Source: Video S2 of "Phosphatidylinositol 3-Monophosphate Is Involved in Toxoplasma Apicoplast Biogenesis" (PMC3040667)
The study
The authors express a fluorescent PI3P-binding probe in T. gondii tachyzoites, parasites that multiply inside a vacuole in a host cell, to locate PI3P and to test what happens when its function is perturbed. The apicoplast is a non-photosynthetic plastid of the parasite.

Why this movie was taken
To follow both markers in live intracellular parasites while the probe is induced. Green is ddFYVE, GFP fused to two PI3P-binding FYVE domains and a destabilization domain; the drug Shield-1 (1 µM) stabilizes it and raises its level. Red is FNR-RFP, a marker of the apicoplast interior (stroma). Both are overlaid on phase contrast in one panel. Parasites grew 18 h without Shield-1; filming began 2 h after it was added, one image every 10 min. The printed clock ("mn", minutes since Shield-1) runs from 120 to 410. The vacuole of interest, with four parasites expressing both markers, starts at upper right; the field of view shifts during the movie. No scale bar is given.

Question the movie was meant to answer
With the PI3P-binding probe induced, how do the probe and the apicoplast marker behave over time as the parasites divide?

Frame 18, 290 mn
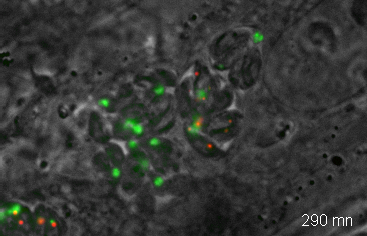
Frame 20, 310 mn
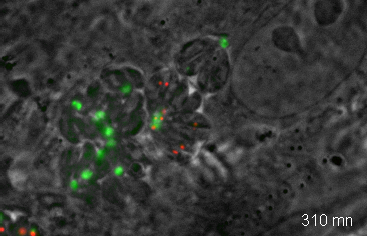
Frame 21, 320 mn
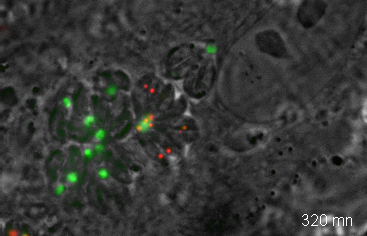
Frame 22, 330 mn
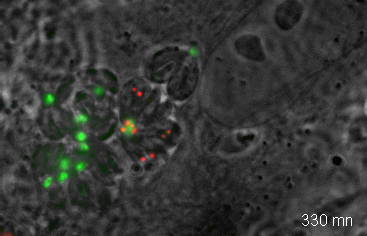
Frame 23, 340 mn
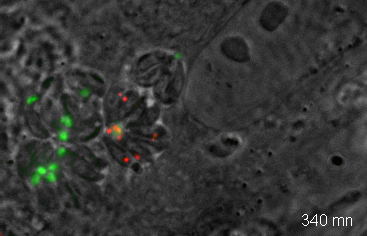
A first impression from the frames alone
Several plastid-marker bodies are left with the PI3P patch in a probable residual body and stay there for about two hours. Seen: about four FNR-RFP bodies travel with the probe foci as these merge, then remain on or around the single patch from 300 to 410 mn, changing arrangement but not dispersing or clearly fusing. The site looks lighter and granular and lies between cell ends. Inference: this is plastid material left out of the daughters. Its number roughly matches the four mothers. Its persistence suggests it is tethered to PI3P-rich membranes and is not quickly degraded, even though PI3P often marks membranes bound for degradation.

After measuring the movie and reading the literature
Plastid pieces left outside daughters persist two hours
In the one group of dividing parasites filmed with both labels, about four or five plastid pieces stayed with the lipid probe in the apparent leftover body between the daughter cells and kept most of their brightness for nearly two hours.

No movie here tests where the parasite surface lies, whether the bodies still import protein, or whether they appear without the probe. The claims concern one vacuole.

When a Toxoplasma tachyzoite divides, its single plastid, the apicoplast, stretches between two forming daughters and is cut so that each gets one. In this vacuole, with the PI3P probe induced, part of the plastid marker does not go to the daughters. The first reader's observation is correct. At 280 mn all 4 of 4 main probe foci already carry red bodies, five in total, while separate red bodies lie in the daughters. Between 290 and 300 mn the foci merge where the daughters' posterior ends meet. In all 12 frames from then to the end, 3 to 6 red bodies, usually four, stay at the patch and change arrangement. Green-only foci in neighbouring vacuoles gave no red peak in 68 measurements, so bleed-through is excluded.

Relative to three pairs of daughter plastids, red in the patch is 1.03 at 300 mn, 1.15-1.28 from 320 to 400 mn, and 1.06 at 410 mn. Other apertures give the same course. The late fall of about 15% counts against perfect constancy, but a focus change could give it, since one plane of a 3 um stack is shown.

The interpretation holds in part. Material left out of the daughters is well supported, though a place in their posterior tips is not strictly excluded. One body per mother is not supported: one focus held two. Persistence of the marker for 110 min is seen; tethering is untested, and confinement in a small compartment would look the same. A stable red protein does not prove an intact plastid.

The paper already reports the core. The S2 legend describes seven labelled daughters, one without label, and additional FNR spots at the GFP signal that accumulates in the residual body at 300 min. Figure 2B marks the cluster, and Figure 2A shows FNR and DNA in residual bodies at 18 h. A PI3-kinase inhibitor gives a similar outcome. Apicoplasts in residual bodies are also reported after loss of ATG18, Atg3 and myosin F.

What I did not find described is the follow-up to 410 mn and the arithmetic: about five bodies left behind but only one of eight daughters unlabelled, so most are surplus pieces. That the plastids were cut on both sides of a PI3P-rich centre is inference. S3 is the same recording and S1 lacks the marker, so there is no repeat. The 18 h images make persistence unsurprising, and interest is low.

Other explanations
1. Bodies lie in posterior tips of daughters still joined to the residual body, about 8%: phase contrast cannot exclude it. Against: they rearrange as one cluster, and EM in the paper shows ddFYVE vesicles (24 h Shield-1) and, after LY294002, an apicoplast in residual bodies. 
2. Green bleed-through, under 1%: tested, 0 red peaks at 68 green-only focus measurements. 
3. Projection of daughters' plastids over the patch, about 3%: seven daughter spots are accounted for elsewhere, so at most one more is expected, against 4-5 bodies. 
4. Within the main explanation, steady red from continued delivery balanced by loss: not tested; low prior because a residual body has no nucleus. 
5. Within the main explanation, simple confinement instead of tethering to PI3P membrane: not tested, at least as likely as tethering. The probe itself may cause the retention; no uninduced movie tests this.

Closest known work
Nearest: PMC3040667 (opened, the source): same event in the same vacuole; it lacks the follow-up to 410 mn, brightness ratio and count. Others opened by word search only: PMC5666157, TgATG18 depletion leaves Cpn60-labelled apicoplasts in residual bodies, fixed cells. PMC8865545, TgAtg3 depletion, apicoplasts accumulate in residual bodies, fixed. PMC10653800, myosin F loss sends some apicoplasts to the residual body. PMC13639030, APP3 loss leaves centrosomes and APP1 there. PMC9624415, no residual-body match. Left as new: only the persistence measurement and surplus count in 1 vacuole.

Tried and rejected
Exact number of bodies by multi-Gaussian fit: fit kept improving up to 7 components, so no exact count is claimed. Mass of the faint seventh daughter spot: fits failed because it is a defocused ring. Lineage from each mother: blocked by focus loss at 210-230 mn and merging at 290 mn. Green level as a test of location: daughters' plastids rise to 34-55 green at 410 mn, and the lowest values at patch bodies are about 24-40, so the ranges overlap and green level alone does not separate the two groups; position does. Claim that the brightness ratio is a lower bound: withdrawn, daughters are clipped too.

